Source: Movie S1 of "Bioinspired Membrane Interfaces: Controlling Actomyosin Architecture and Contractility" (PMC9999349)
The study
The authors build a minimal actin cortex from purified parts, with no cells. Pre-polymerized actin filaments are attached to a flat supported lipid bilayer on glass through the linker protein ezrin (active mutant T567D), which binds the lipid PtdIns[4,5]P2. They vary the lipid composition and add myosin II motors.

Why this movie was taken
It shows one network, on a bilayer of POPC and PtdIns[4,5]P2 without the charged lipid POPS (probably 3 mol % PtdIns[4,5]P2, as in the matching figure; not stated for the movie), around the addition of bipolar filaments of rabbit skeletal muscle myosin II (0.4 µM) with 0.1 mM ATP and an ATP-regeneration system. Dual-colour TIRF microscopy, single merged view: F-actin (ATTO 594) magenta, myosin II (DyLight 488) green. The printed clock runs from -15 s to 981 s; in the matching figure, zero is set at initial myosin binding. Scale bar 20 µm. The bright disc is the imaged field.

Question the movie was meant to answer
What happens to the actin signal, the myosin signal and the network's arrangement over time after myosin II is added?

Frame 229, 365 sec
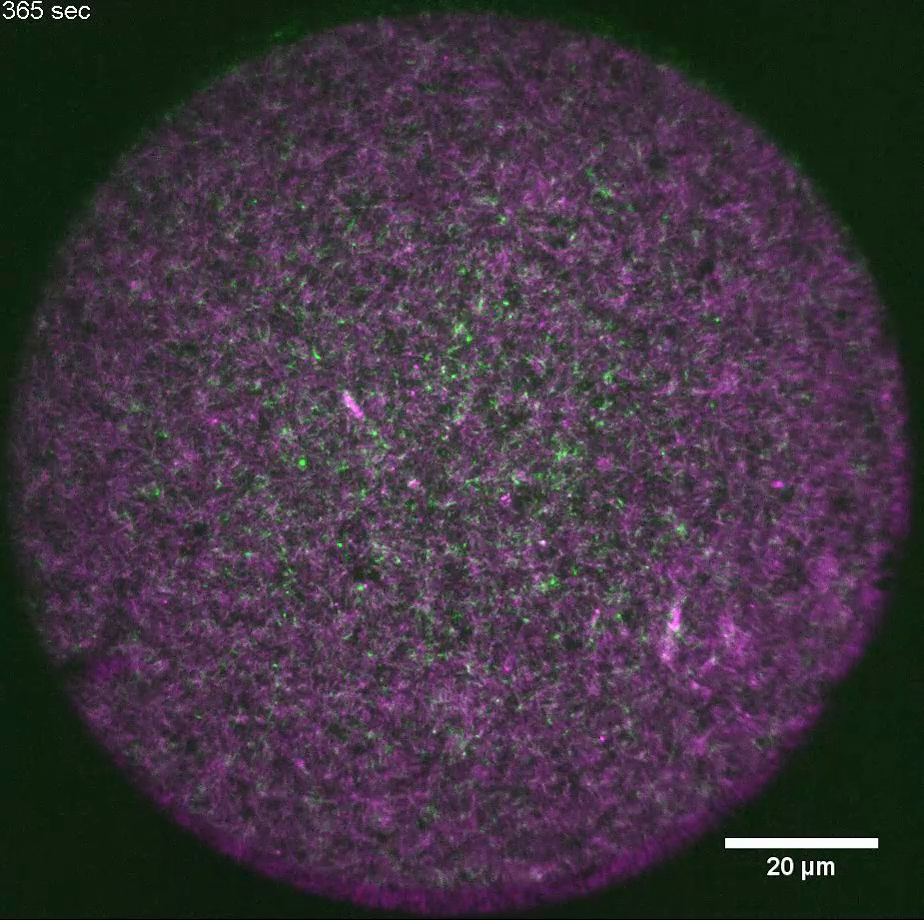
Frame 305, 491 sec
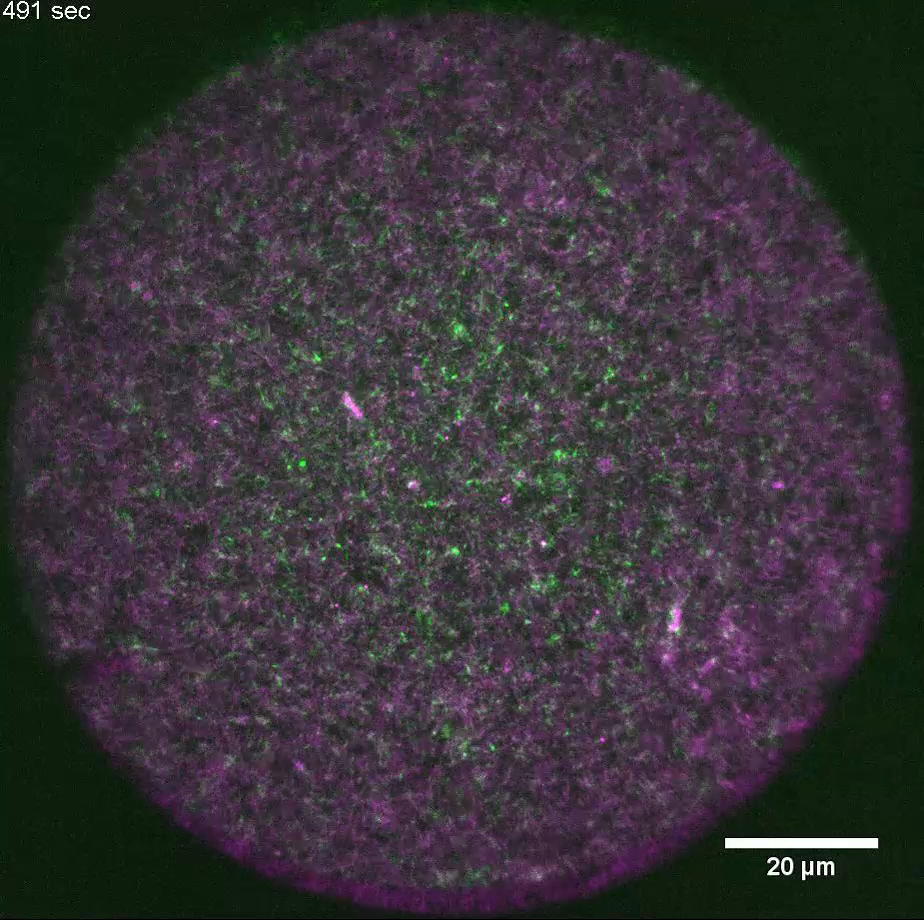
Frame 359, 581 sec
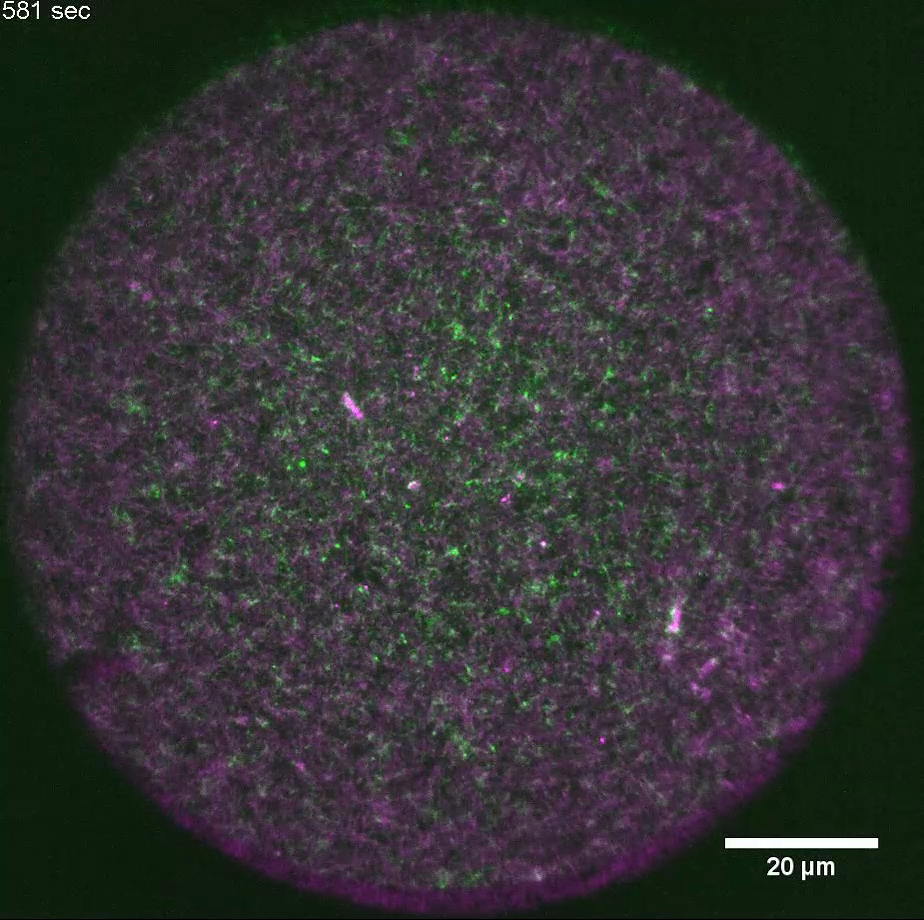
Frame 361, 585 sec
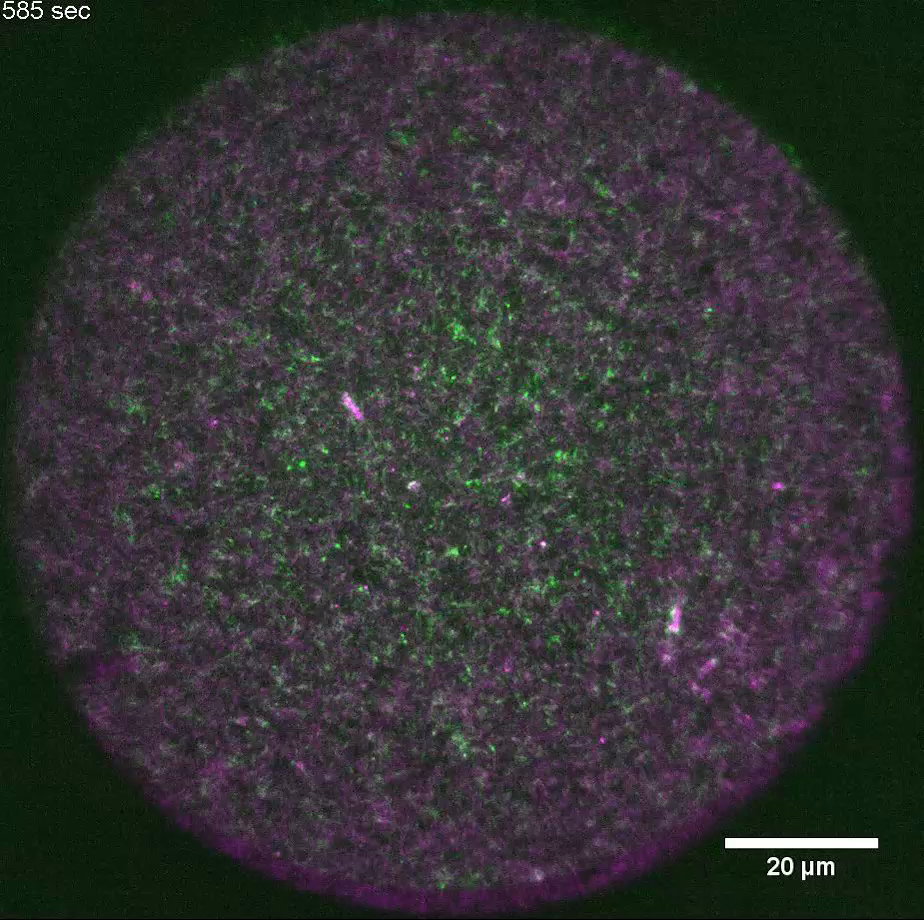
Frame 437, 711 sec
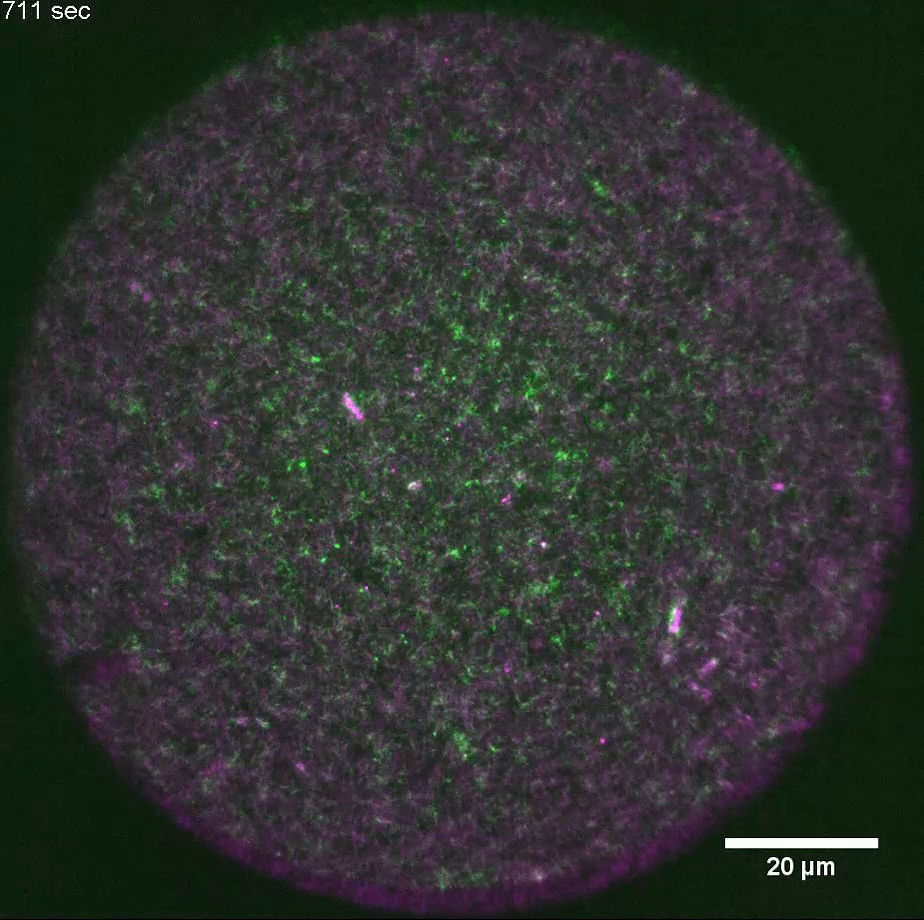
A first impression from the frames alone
Straight, blunt rods of similar size outlast the fading actin mesh. Seen: several straight rods, about 3-4 µm long and roughly a micrometre wide, stay fixed while the mesh around them fades. They lie at different angles. The two brightest are already present at -15 s and are clipped on the display. By the earlier measurements, two fainter rods lose only about 10-20% after 365 s while nearby mesh loses nearly half. Inference: one common bleaching rate with no exchange would dim both in proportion, so either the rods resist bleaching or gain actin, or the mesh loses filaments. The similar size and blunt ends suggest a size-limited bundle or paracrystal. A contaminant such as rod-shaped bacteria or debris that takes up dye is also possible and would change the reading.

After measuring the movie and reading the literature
Stubby actin rods outlast the fading mesh
In one movie of an artificial actin layer, four short blunt rods in the actin channel kept most of their brightness for 16 minutes while the mesh beside them lost about 70-80%; at least two were there before the motor protein was added, and what they are was not tested.

What the rods are, and why they keep their signal, cannot be tested here: there is no DNA stain, severing experiment, raw data or motor-free time series containing a rod. What can be checked is whether they outlast the mesh, and they do.

In this one movie four straight, blunt rods stay fixed for 16 minutes once a small shared drift is removed. With outlines drawn on late frames, 4 of 4 keep 84-89% of their actin-channel signal, while nearby mesh pixels that began at the same display value keep 20-29%. The equal start rules out a fixed display curve, and clipping is slight or absent. With outlines drawn on the opening frames, the numbers fall to 71, 82 and 73%, and the fourth rod merges with haze and keeps 53%; the local mesh keeps 33-42%. Of 286 bright early objects only 9 keep more than 0.6, and these include round grains. Widths are alike, about 1 µm, but lengths vary, so "similar size" is only partly right.

Two of the four rods are plain before myosin; the others are faint, one barely matching its later shape. Blunt rods of similar size appear in the paper's motor-free Fig. 3A, without comment. The Methods mention spinning down actin aggregates. Neither of the two other movies shows clear isolated rods.

Over the whole run mesh fading follows starting brightness from centre to edge, suggesting light damage, though not in separate time windows. The motor-free control loses about 6% in 100 s against about 14.5% with myosin, so filament loss probably contributes. The rods may bleach slowly or replace what they lose. A myosin link is not excluded: myosin signal on the rods climbs, myosin clusters in general keep more actin signal (median 0.49, 212 clusters), and retention tracks myosin gain among early objects. But it tracks distance from the centre equally well, and the link vanishes among late-selected objects.

Most likely, at about 55%, these are dense actin inclusions from the preparation, unmasked as the mesh dims. Labelled contaminants and myosin-linked retention remain serious rivals. The closest known result is the source paper's own stills, and myosin compaction of membrane-bound actin is published (PMC3545444). Only the rods' time course is new, and it mainly serves as a caution for whole-field intensity measurements late in such movies.

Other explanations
1) Contaminant such as rod-shaped bacteria or dye-binding debris (about 20%). For: size, blunt ends, fixed position; the actin label is amine-reactive, so left-over dye could label other protein (inference). Against: variable lengths and shapes (bent piece, blocks, grains); late myosin signal, though sticky debris might also gain it. Untested.
2) Myosin-linked retention or actin gain by compaction (about 20% as main cause). For: 212 myosin clusters keep a median 0.49 of red; among 286 early objects retention correlates with green gain (rho 0.56); B's FWHM length rises 2.25->3.18 µm; compaction is published (PMC3545444). Against: retention correlates equally with radius (rho 0.54), and the two were not separated; among 46 late-selected objects there is no correlation with green gain (rho 0.10, p=0.50); A and B pre-date myosin; rods occur motor-free; totals do not rise except in grain F (107%); B's growth may only be its bright surround fading.
3) Ordered paracrystal or width-limited bundle (sub-case of the best reading, about 8%). For: similar widths, straightness. Against: variable length; width close to what blur and thresholding allow; no ultrastructure.
4) Display clipping, gamma or codec artefact (about 3%). Against: equal-starting-value test and low clipped fraction.
5) Green bleed-through into red (about 2%). Against: rods are red with almost no green excess before myosin.

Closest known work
Nearest opened: PMC9999349 (source). Same rods visible in motor-free stills; mesh loss plotted. Left as new: only the time course, i.e. that 4 rods in one movie keep signal as the mesh fades.
PMC3545444 (Vogel 2013; passages opened): myofilaments fragment membrane-bound actin and gather it into foci. Same: actin retained in compact objects under myosin. Differs: foci are made by myosin; at least two rods here pre-date it.
PMC7616522 (protocol; passages opened): bright bilayer patches and aggregated probe as preparation faults. Same: bright preparation defects. Differs: not actin rods.
PMC7895399 (passages opened): self-quenching of crowded dyes in a TIRF field. Bears on a possible mechanism only; other dyes, no actin.
Abstracts only: PMC4556452 (magnesium-bundled F-actin), PMC7846802 and PMC7175421 (myosin on membrane-linked actin).

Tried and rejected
Rods as a clipping artefact: rejected. Background-subtracted rise as proof of actin gain: rejected, since overlying mesh cannot be removed and almost every late-selected object shows it. Late-selected statistics (46 objects, median kept 0.63) treated as biased by outcome; early selection preferred, and it gives lower rod values (71-82% for A, C, D; 53% for merged B). Initial brightness alone as protection: rejected, bright clumps fade like mesh. Single-rate bleaching of the mesh: not supported window by window. Myosin link: neither confirmed nor rejected; the radius confound was not separated. Elongated-object search in the other movies gave 10 and 1 hits, judged by eye to be bundle or aster parts; that judgement is not blinded. Searches for bleaching-resistant actin rods or light-dependent actin loss found nothing direct, but were broad, so absence is weak evidence.

